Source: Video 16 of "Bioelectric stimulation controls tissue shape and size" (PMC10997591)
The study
The authors grow hollow epithelial tissues in gel, mainly MDCK kidney cysts, apply a direct current electric field in a perfused bioreactor, and film how the tissues respond.

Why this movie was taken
It extends the work from kidney cysts to a tissue with several cell types and a more complex shape. It shows a mouse intestinal stem cell organoid (from CD-1 mice) grown in Matrigel, with no inhibitor mentioned. The organoid is hollow, with a main cavity and lobes; the paper calls the high-curvature lobe tips crypts. Single panel, 20x transmitted light, no fluorescent marker; grey levels are not a molecular signal. Medium current (1.1 mA/mm², about 7.5 V/cm). One frame per minute, printed clock 0 to 240 min. "Field OFF" and "Field -->" labels give the field state and direction (rightward; anode left, cathode right). The stated schedule is 30 min off, 2 h 30 min on, 1 h off, but the last frame (240 min) still reads "Field -->", so the time of switch-off is unsure. Scale bar 100 µm.

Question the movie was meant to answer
Does the organoid's size, shape or internal content change when the field is applied or removed, and if so where and when?

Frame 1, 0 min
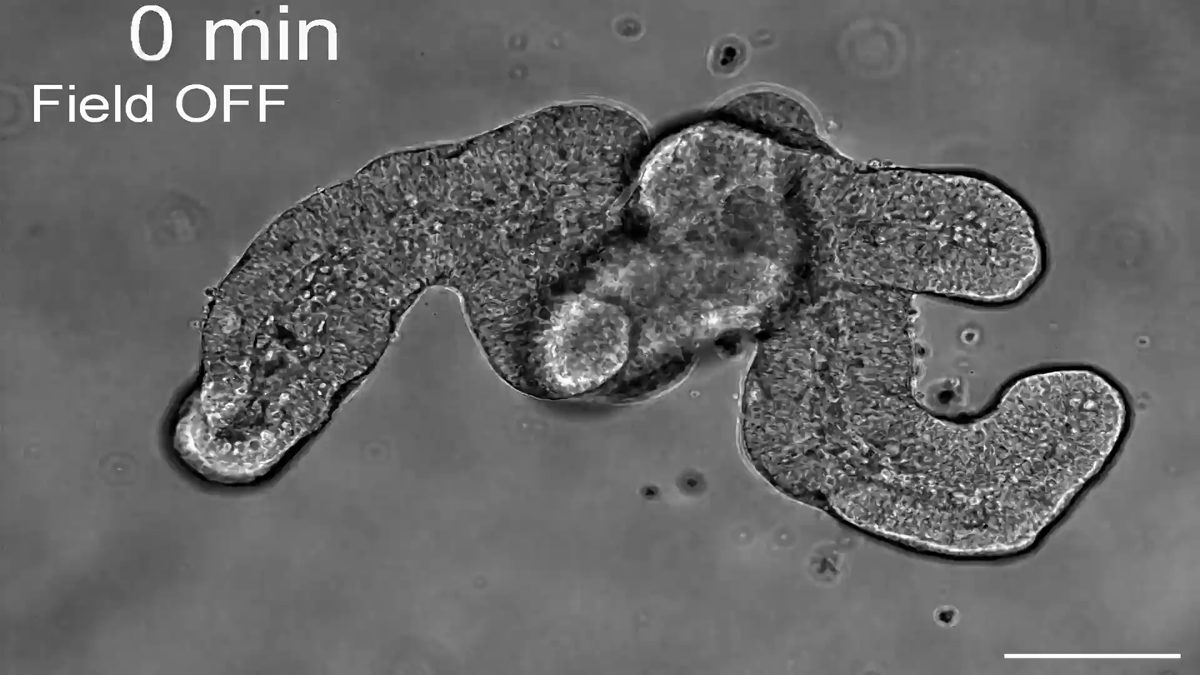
This organoid is a closed intestinal epithelium, one cell layer folded around a lumen, with the apical faces normally turned inward and the basal faces against the Matrigel. In such organoids, stem cells and Paneth cells occupy the crypts, while absorptive and secretory descendants line the main cavity and eventually shed into it. Tight junctions seal the layer; ion transport, including chloride secretion through CFTR, draws water in, and lumen volume reflects the balance of secretion, absorption, leak and wall tension.

Before stimulation, the organoid is well budded and its boundary intact: several long, blunt crypt-like lobes extend from a central body, spanning roughly 550 µm. The lobes look thick-walled and densely cellular, with no wide clear lumen, so the tissue is probably not strongly inflated. Coarse granular material along the lobe toward the anode could be Paneth granules or luminal contents; without a marker I cannot say. The mottled centre may hold shed cells, but overlapping, out-of-focus lobes would look similar.

The field will drop about 0.4 V across this length, loading anode- and cathode-facing cells differently. The experiment asks whether that alters ion and water transport enough to swell or reshape the cavity and crypts, and whether they recover.

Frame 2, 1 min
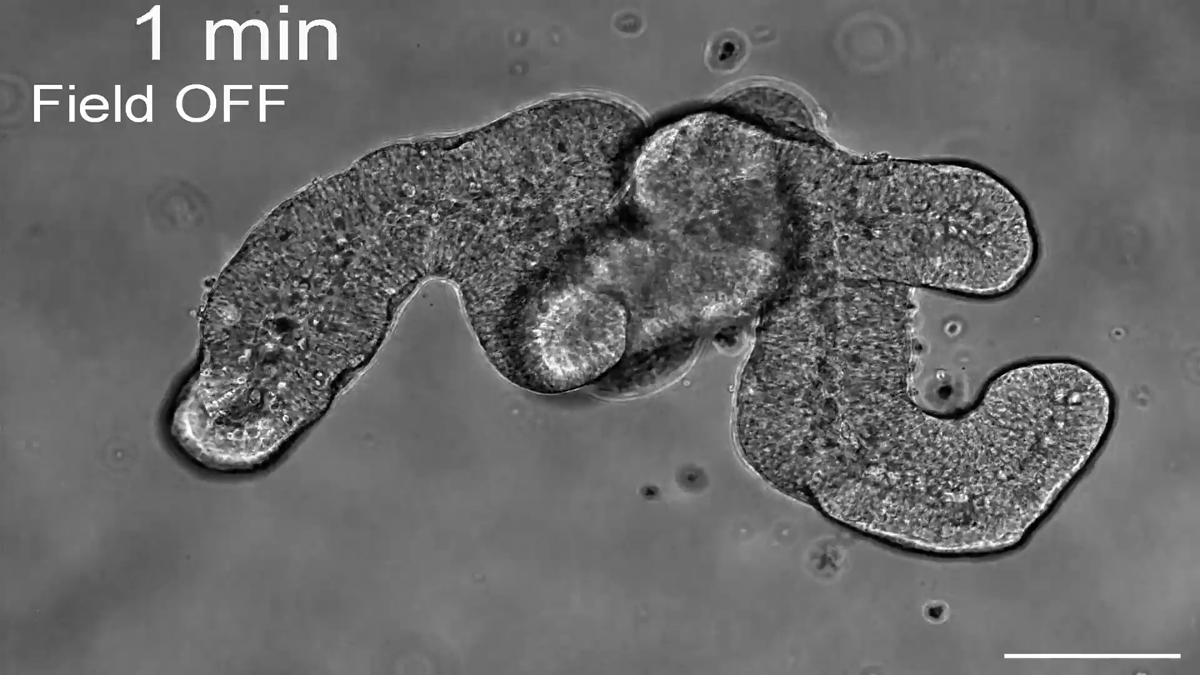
The organoid is still in its unstimulated baseline, and I see no sign of fluid gain or loss, budding or rupture. Each lobe keeps its width and a continuous basal outline, and no clear lumen opens. The lower cathode-side crypt tip sits roughly 9 to 11 µm closer to the body and the upper one about 1 to 5 µm, but particles in the nearby gel also shift, by up to 6 to 8 µm, so the tissue and Matrigel are probably settling together. A crypt pulling in by its own contraction cannot be excluded, though one minute is too short for growth or cell migration to do this.

The epithelium's architecture is easier to read, probably through a slight focus change: fine striations run perpendicular to the lobe walls, as expected of tall columnar cells spanning from base to apex. The small round lobe in the centre shows the same pattern radially, favouring an overlapping crypt seen nearly end-on over shed cells there. This small pre-field displacement sets a caution for later: movement alone will not prove a field response.

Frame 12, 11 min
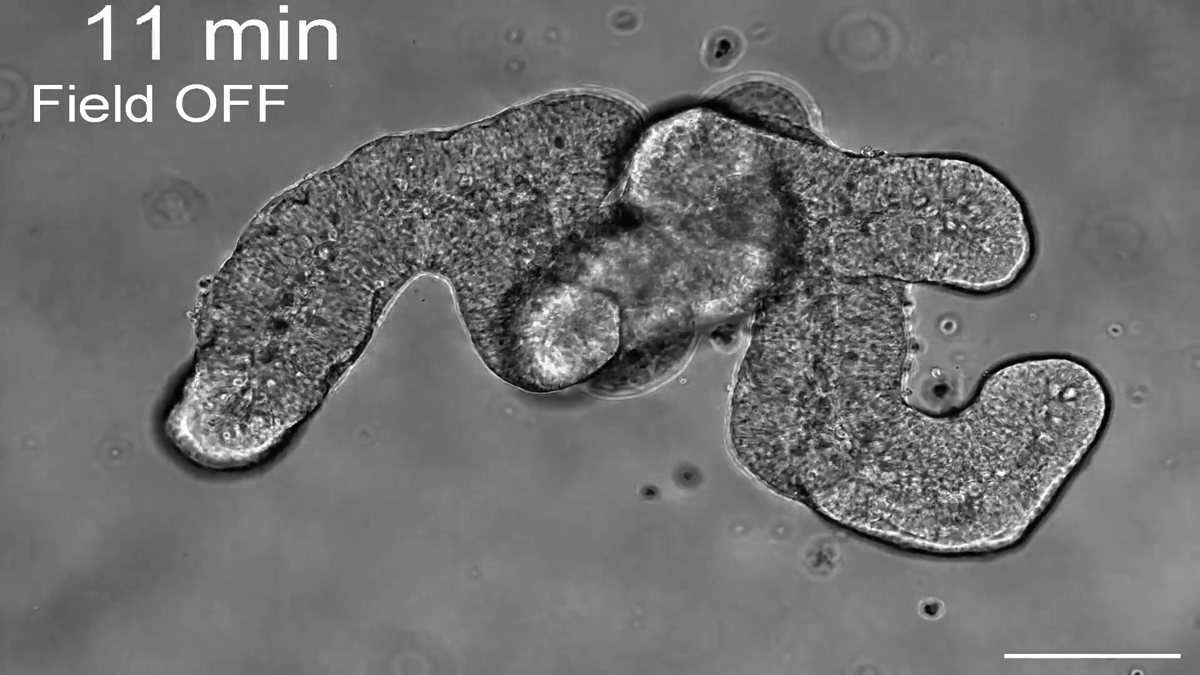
The organoid is holding a steady state: with no field applied, its walls and volume show no net change over ten minutes. The crypt lobes keep their widths, the notches between them stay equally deep, and the basal outline remains closed. The whole tissue moves about 3 µm, but particles in the gel move with it, so this is carriage by the Matrigel or stage and not crypts contracting or migrating.

Stable volume means that water entering by secretion is roughly matched by absorption and leak, or that both fluxes are small; the outline cannot separate these. Stem cells are probably still cycling, but ten minutes is too short for division to enlarge a crypt measurably.

Round refractile bodies stand out more clearly in the cathode-side crypt tips, and the dark body in the anode-side lobe fades. Paneth granules, vacuoles or shed cells could look like this, but texture sharpens and blurs across the tissue as focus drifts, so I would not call it secretion or shedding.

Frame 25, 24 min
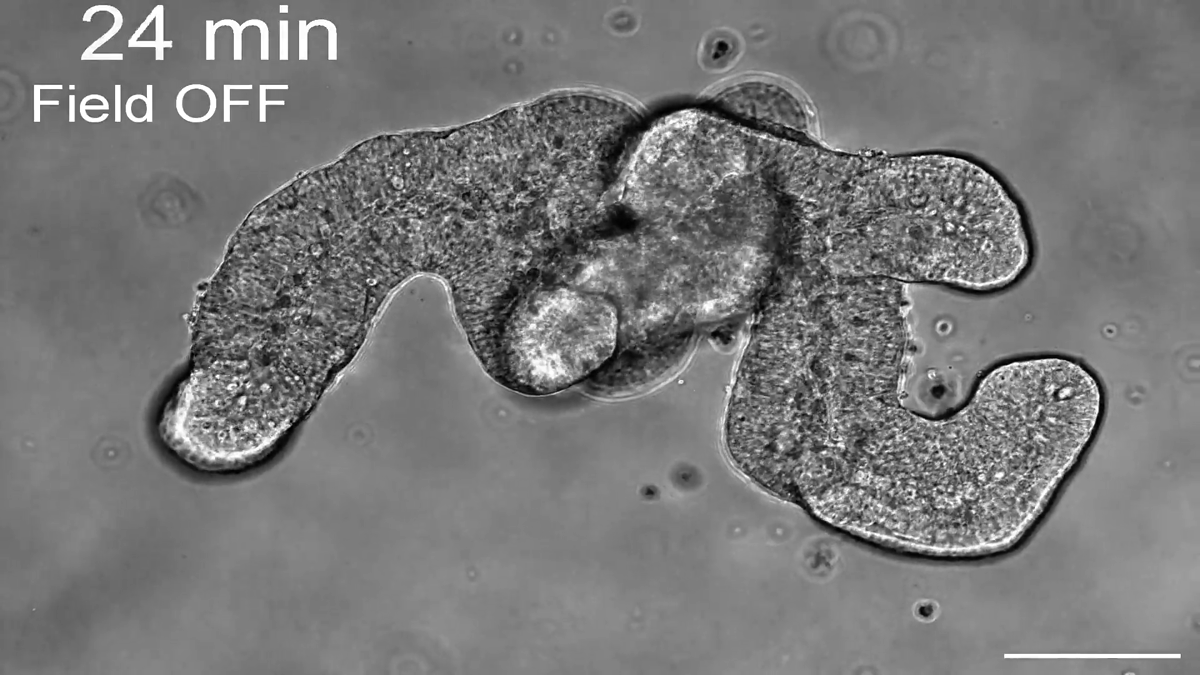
The organoid is still holding its size and shape without a field, now for 24 minutes. The crypt lobes keep their width and the notches between them their depth, while no clear lumen opens and the basal outline stays closed. Any net fluid flux must therefore be too small to show in the outline. Most of the 2 to 5 µm displacement toward the anode is shared by nearby gel particles. The tip of the lower cathode-side crypt moves perhaps 3 µm more than they do, too little to separate local contraction from tilt or uneven gel creep.

Inside that tip, refractile bodies that looked separate now look like one elongated inclusion, and round bodies stand out more in the anode-side tip. Cells or vacuoles may be rearranging within a stable wall, but focus drift could do the same. The end-on crypt keeps its radial cell pattern and diameter. A useful field response should exceed this drift and change lobe width or lumen.

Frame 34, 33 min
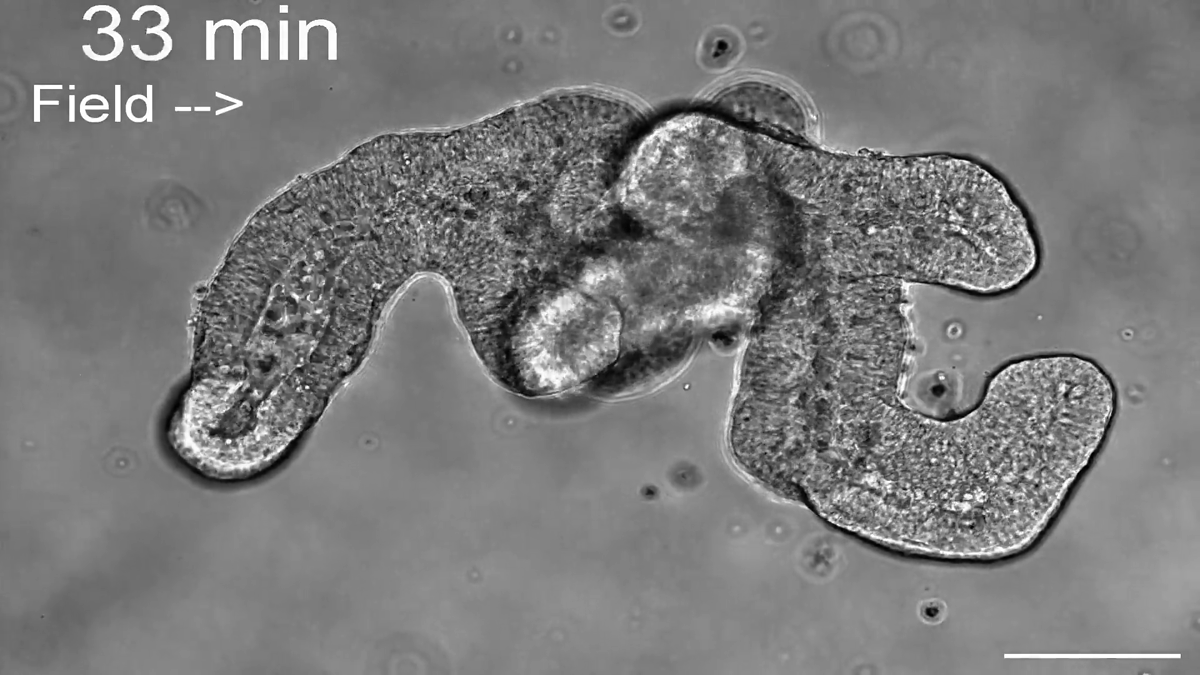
The epithelium is responding within a minute or two of the field coming on: the nearly closed lumen of the anode-side crypt is opening. At 30 min this crypt still looks solid. By 31 min a dark cavity ringed by wall appears at its tip, and by 33 min it continues as a channel up the lobe, roughly 30 µm wide and holding round bodies that are probably shed cells. The end-on crypt also gains a darker centre inside its radial cells, and a thin cleft shows in the upper cathode-side tip.

This is too fast for growth. The field has probably shifted ion transport so that water enters the lumen, though fluid redistributed from connected cavities would look similar. Lobe width barely rises, so the wall may be thinning around the new space. The lower cathode-side tip advances about 6 to 7 µm, but the gel around it jumps toward the cathode by 2 to 4 µm in the same minutes, so true extension is uncertain. A focus shift at switch-on could expose a pre-existing lumen, but the onset timing and the cavity's progression favour opening.

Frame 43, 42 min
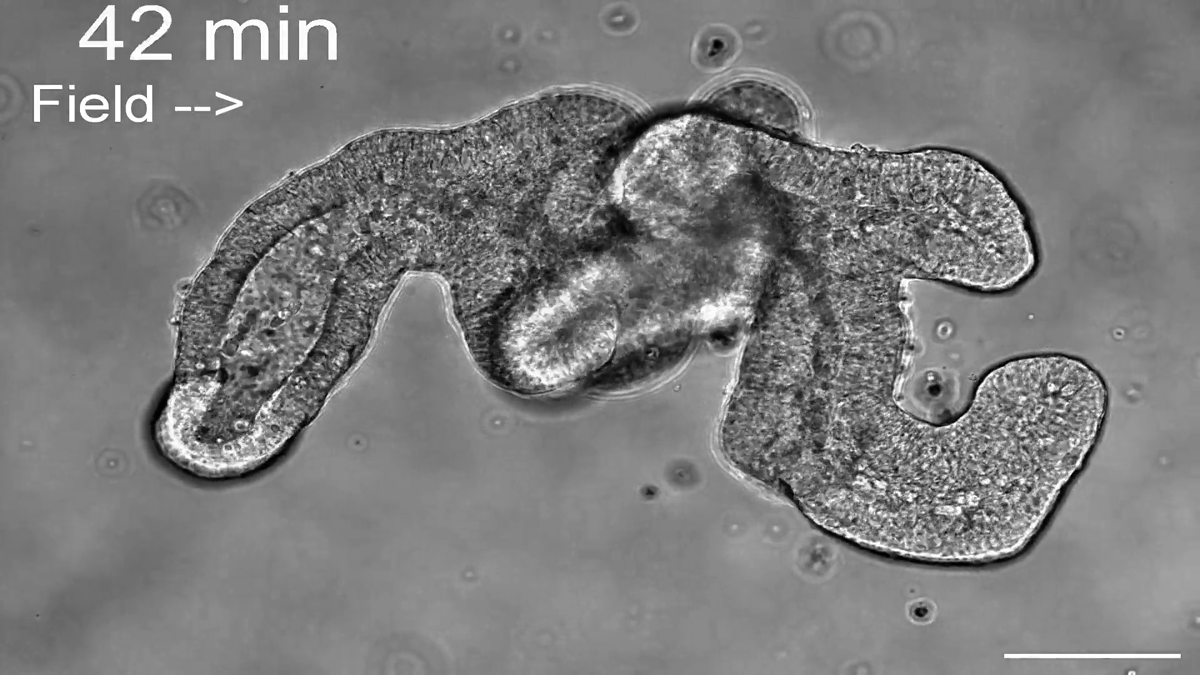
The anode-side crypt is inflating: its lumen widens from roughly 30 to 50 µm and now has a smooth, sharply defined apical border, with most of the gain by about 39 min. The lobe widens much less, perhaps 5 µm, so the columnar wall appears to thin as it stretches around the cavity. Probably ions secreted into the sealed lumen draw water after them, though inflow from connected cavities, or water given up by the wall cells, could contribute. The probable shed cells spread through the larger space, with no sign of expulsion or a breach in the basal outline.

The end-on crypt and its centre both become elongated, consistent with its lumen opening too, and a darker longitudinal band emerges in the cathode-side trunk. Both cathode-side tips stay densely packed. The cleft noted in the upper one has faded, so it was probably a focus effect. Most movement toward the anode is shared with the gel, so I would not call it migration.

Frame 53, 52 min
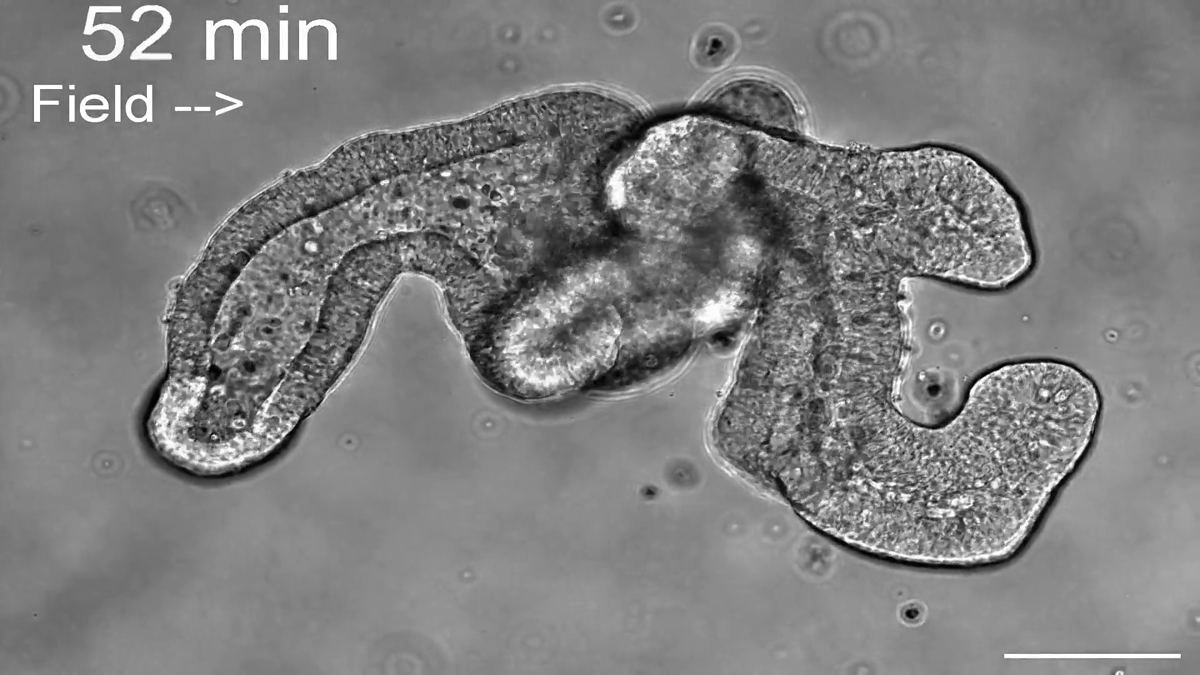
The anode-side crypt's lumen is extending from the tip toward the central body, opening a continuous cavity through most of the lobe. Its apical border advances gradually to 50 min, then the proximal trunk opens almost at once between 50 and 51 min, gaining roughly 110 µm overall. The trunk, which showed only packed cells, now has two distinct columnar walls around a space some 30 µm wide. Nearer the tip, lumen width stays close to 50 µm, so growth is now mainly lengthwise.

Continued secretion probably pries apart closely apposed apical faces, and such faces could part suddenly once pressure exceeds their adhesion. The one-minute jump is confined to this lobe and the bud beside it, while the cathode-side crypts keep their texture, so a focus change of the whole field is unlikely; the lobe itself may have tilted or lifted. No other cavity visibly shrinks to supply the fluid, though out-of-focus donors remain possible. The many round bodies inside are probably shed cells that had packed this lumen and are now loosened. Lobe width barely changes, implying wall thinning or swelling in depth.

The cathode-side trunk's dark band sharpens slightly, but its crypts remain dense, keeping the response asymmetric. The tip's 5 µm anodal movement is largely shared by the gel.

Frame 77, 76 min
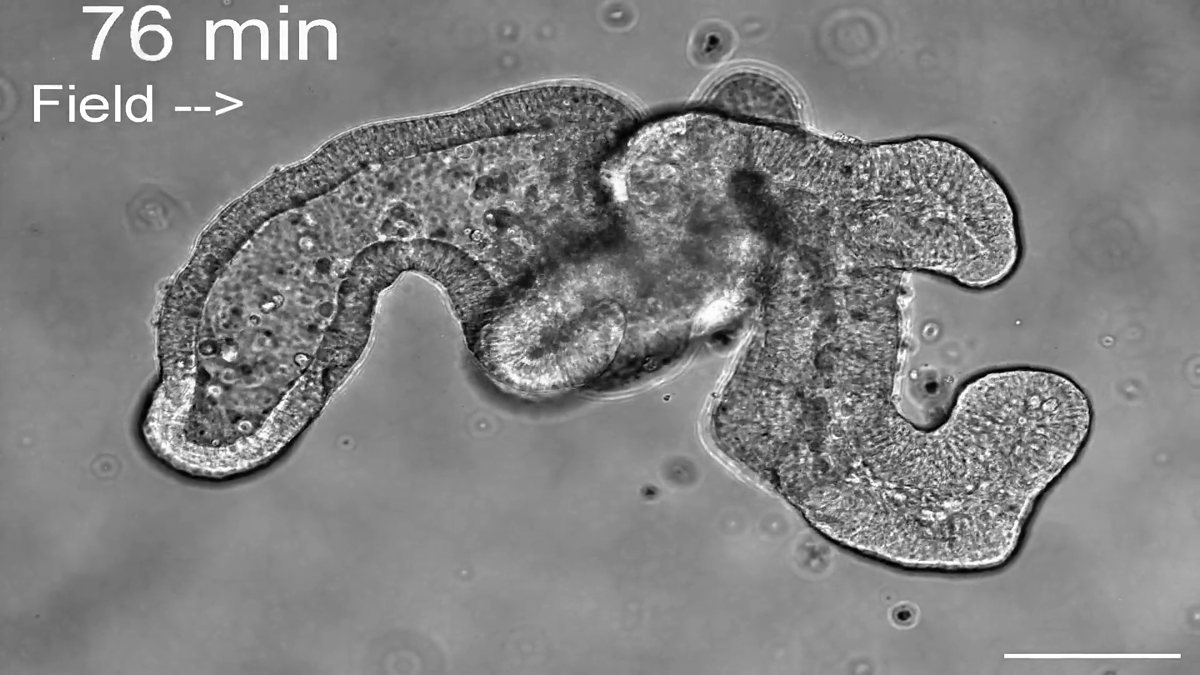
The anode-side crypt keeps inflating, and its growth has turned from lengthening back to widening along the lobe. At the bend the lumen grows steadily from about 35 to 50 µm. The outer wall thins modestly, from roughly 24 to 20 µm, while the basal outline bulges about 4 to 7 µm, so wall thinning, earlier inferred, is now seen directly. The columnar cells probably flatten as luminal pressure stretches them, although water leaving the cells could also thin the wall.

From about 68 min, large round bodies gather along the apical border of the inner wall, which becomes less smooth. They may be cells extruding from the stretched epithelium, apical blebs, or previously shed cells carried into focus. No breach of the basal outline is visible.

The cathode-side crypts remain dense without a wide lumen, but the lower one changes shape: its straight outer flank kinks inward into a shallow basal indentation. Its columnar cells may be constricting there, as in an early crypt division, or the tip may be pulled out of line. The upper tip draws back about 5 to 7 µm, somewhat more than nearby gel particles, and the lower one about 4 µm, no more than its gel. Slight shortening of the upper crypt would fit fluid moving toward the anode-side cavity, but uneven gel drift or tilt remains possible.

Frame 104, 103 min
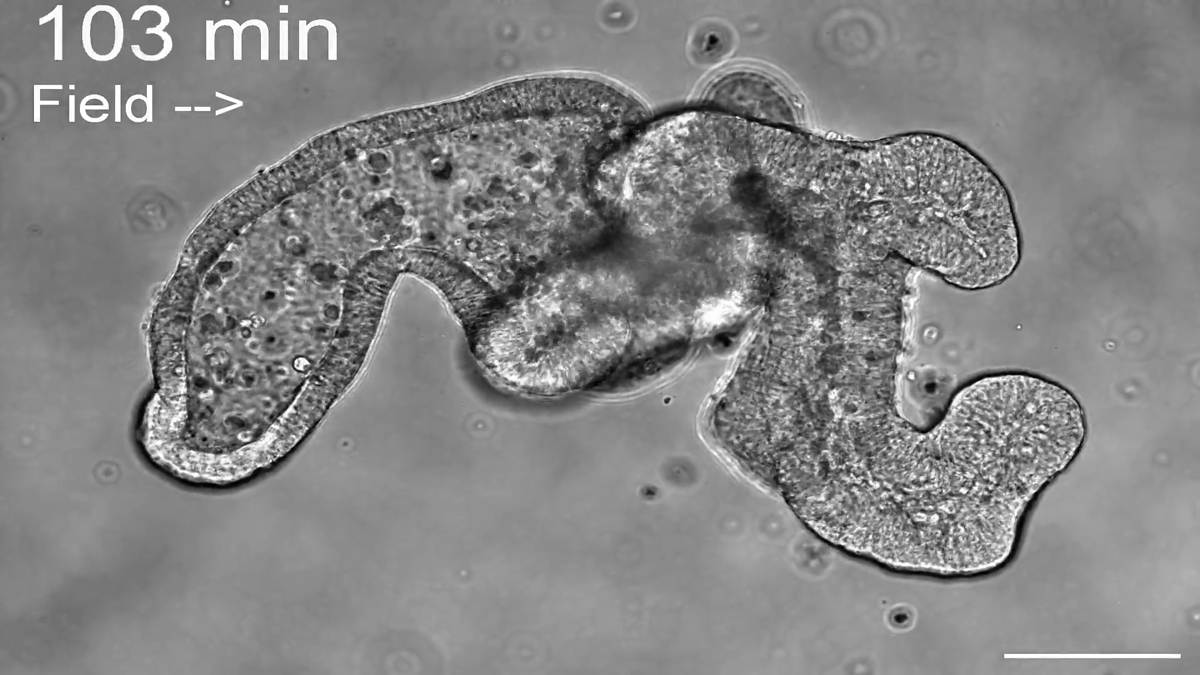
The anode-side crypt keeps inflating, and the tissue itself is now visibly expanding. Its lumen gains roughly 10 µm in width along the outer arm, while the outer basal outline moves outward by about 5 to 7 µm, more than nearby gel particles move. Wall thinning alone would not push the basal side out, so the lobe has probably taken in water across the epithelium or from connected cavities. The inner wall at the bend also thins slightly, from about 17 to 14 µm, as its columnar cells probably shorten under tension.

The large vacuolated cluster beside the inner wall comes free of it, and more separate round bodies appear, especially after 90 min. This favours old shed cells loosening and swelling in diluted contents, though fresh extrusion or a focus change could contribute. The basal outline stays closed.

The cathode-side crypts remain dense, with only drift-sized displacement. The slight shortening suggested earlier does not progress, which weakens the idea that they supply the fluid.

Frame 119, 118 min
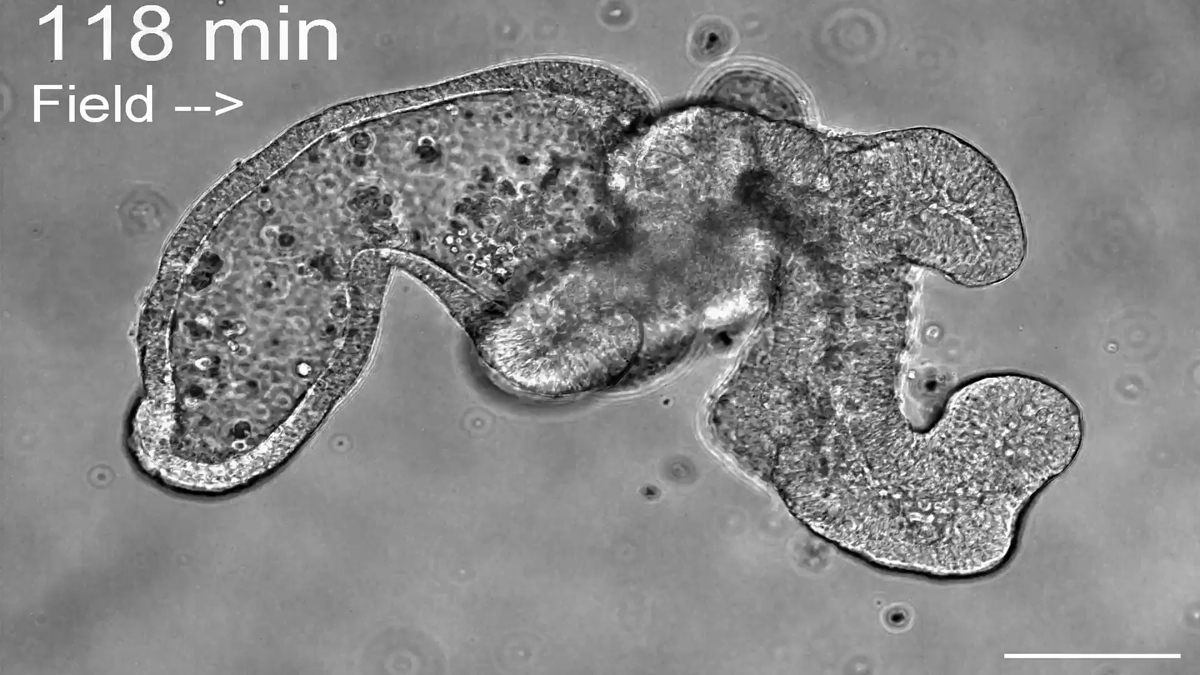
The anode-side crypt continues to inflate, and its basal surface is now clearly pushed outward. The outer outline bulges roughly 8 to 11 µm along the proximal arm and outer bend and about 6 µm along the distal arm, mostly after about 110 min, while distant gel particles stay nearly still, so carriage by the gel cannot explain it. The inner wall at the bend thins from about 14 to 10 µm and the outer wall thins modestly. Continued secretion driving water into a sealed lumen best fits this, with columnar cells shortening as the wall stretches; the outline stays closed.

Near the central body, the packed luminal contents break up into distinct round and refractile bodies, probably old shed cells loosening as fluid reaches the lobe's neck, although fresh shedding or focus change could contribute. The bright apical line is likely optical, not new brush border.

The cathode-side crypts remain dense. A branched cleft is clearer in the upper tip, perhaps a narrow lumen, but the earlier cleft there faded, so I would not call it opening.

